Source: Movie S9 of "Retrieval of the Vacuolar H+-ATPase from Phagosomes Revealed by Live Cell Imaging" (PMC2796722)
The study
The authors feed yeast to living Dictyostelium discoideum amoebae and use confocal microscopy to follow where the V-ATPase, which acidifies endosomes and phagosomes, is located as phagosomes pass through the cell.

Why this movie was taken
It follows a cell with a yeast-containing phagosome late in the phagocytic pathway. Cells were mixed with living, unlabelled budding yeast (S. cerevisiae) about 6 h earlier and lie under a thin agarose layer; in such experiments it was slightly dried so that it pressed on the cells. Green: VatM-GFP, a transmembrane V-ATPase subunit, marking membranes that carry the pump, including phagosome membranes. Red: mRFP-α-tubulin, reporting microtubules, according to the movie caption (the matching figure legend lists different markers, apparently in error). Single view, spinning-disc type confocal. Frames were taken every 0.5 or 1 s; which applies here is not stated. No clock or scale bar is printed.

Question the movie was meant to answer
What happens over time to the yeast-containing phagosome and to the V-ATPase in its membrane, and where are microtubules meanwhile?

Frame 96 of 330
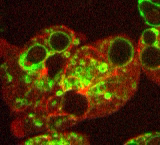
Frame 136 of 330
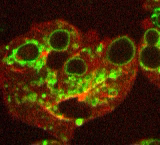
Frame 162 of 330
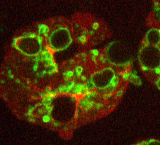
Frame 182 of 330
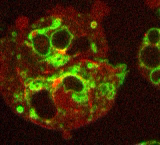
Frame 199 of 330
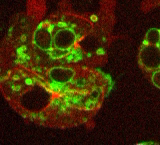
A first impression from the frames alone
Exocytosed pump spreads around one bleb but not along the neighbouring cortex. Seen: a tubulin-filled bleb is outlined by VatM all the way round by frames 142-151, as the parent's rim fades. The adjoining plasma membrane shows no comparable line, and blebs elsewhere on both cells carry no obvious VatM before or afterwards. Known: new bleb membrane is detached from the actin cortex, and a cortex can restrict transmembrane proteins. Inference: the phagosome membrane connected to the surface about 15 frames before any gap was visible, the pump diffused freely in cortex-free bleb membrane, and attached cortex acted as a fence. The phagosome membrane may even have supplied the bleb's surface. This would make the bleb an early reporter of an otherwise unseen fusion pore. Local fusion of VatM vesicles with the bleb is the main alternative.

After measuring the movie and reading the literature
Proton pump coats one bleb beside opening phagosome
In one filmed amoeba, a single surface blister next to a yeast-containing compartment carried the cell's proton pump all along its visible margin about fifteen frames before that compartment visibly opened, while other blisters carried none; where the pump came from is not settled.

The decisive tests cannot be made from this movie: it has no actin marker, no soluble phagosome dye, no depth series and no photobleaching. What follows rests on one bleb in one cell.

The observation is real. The cell edge is bare through frame 140; a green haze appears at 141; at 142 a tubulin-filled bleb outlined by the pump marker is in focus. Its margin measures 62-90 levels. None of 17 control measurements on other blebs, twelve here at 12-19 and five in Movie S8 at 17-27, carries comparable label. The attached edge further down has no line. The stretch of edge nearest the phagosome cannot be judged, because pump-bearing membrane lies there.

The parent phagosome's free rim begins to fade faster at frame 139 (range 137-141.5). A break fits better than a straight line, clearly at 255-345 degrees, though not at 200-225. A neighbouring phagosome's rim changes at frame 133 instead and then stays roughly level. The gap in the parent is visible at about 158, some fifteen frames after the bleb.

Two sources remain. The phagosome may already have been joined to the surface and fed the bleb (about 50%). Or a pump-rich vesicle or tubule fused at its base (about 40%). Strongly for the second, a ring at the base appears in the same frames as the bleb: its signal rises from 814 to 9,074 between frames 140 and 142. Against it, the ring does not empty afterwards. Both could also have entered the focal plane together. Against simple spread from the phagosome, the bleb becomes as bright as or brighter than the parent's free rim by frames 150-154, and no spreading front is seen.

The proposed cortical fence is untested (about 20%). In S8 a non-bleb edge beside an opening phagosome carries label, although vesicles blur that measurement. Nor is the bleb the earliest sign of opening: the authors place contact with the medium at phagosome expansion, which occurs here around frames 114-131. That timing is carried over from other cells, not measured here.

The paper reports transfer of the pump to a surface patch and its Fig. 5B prints this very bleb at 114 s without comment. Restricted spread of lysosomal membrane protein is known in fibroblasts. No second pump-outlined bleb was found in four other movies, only one of them a close comparison. What is new is small: an unremarked, selectively labelled bleb, seen once, of unsettled source.

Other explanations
(1) Local fusion of VatM-rich vesicle(s), or a tubule, at the bleb site, about 40% as main source. For: ring signal rises 814 to 9,074 over frames 140-142, with the bleb; full label at once; in S8 a small VatM compartment at the edge is followed by a labelled edge. Against: ring does not empty afterwards; parent fades in step. Ring may itself be connected to the phagosome, merging (1) and the best reading. (2) Bleb and ring both slid into the focal plane: likely shifts the birth time by a frame or more and could explain their joint appearance; does not explain the label being absent from other blebs. (3) Attached cortex acts as a fence, as an addition to either source: about 20%. For: no line at y 92-108. Against: no actin marker; bleb is nearer the source; the edge nearest the phagosome is obscured by VatM; in S8 a non-bleb edge beside the opening phagosome is green (maximum 70-80, inside 52-63, frames 177-190), though vesicles contaminate that measurement and give equal or higher values at frames 113-165. (4) Red bleed-through, bleaching or gain: excluded for the bleb by controls; bleaching is not excluded as a small contributor to the slow early fade. (5) Parent fade from tilt or focus: radius 13.2-13.5 px over frames 136-156 argues against a large shift only.

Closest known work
Nearest: PMC2796722 (source; opened): same event and same transfer of pump to a local membrane patch, earlier opening inferred; its Fig. 5B even prints the bleb. New: recognition that this bleb is pump-labelled while 0 of 17 control measurements are, and its timing against parent fading. PMC439782 (passages opened): in fibroblasts, lysosomal membrane protein stays behind in partial release, and spreads only in a restricted way after full release; same idea of local retention, but no bleb and a different cell and protein. Seen only in search results, not opened: PMC4265843 (lipid diffusion in compartmentalised and blebbed membrane), PMC9037949 and PMC7007555 (Dictyostelium blebs under agarose or pressure).

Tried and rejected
Corrected from the first draft: S8 controls were five of seven seeds, not five of six. Threshold segmentation of the bleb crashed, replaced by rays; the first ray version read the rim badly. The parent's lower rim does not fade; at 20-70 deg it rises after frame 144, but cytoplasmic vesicles overlap it, so it is set aside rather than counted as support. A membrane budget was not computed, as 3-D shape is unknown. S8 edge measurement is contaminated by vesicles. Early-reporter claim rejected as stated: the paper's model places the opening earlier. Literature searches for bleb membrane supplied by exocytosis found no match; that is absence in ten or fewer abstract searches only.

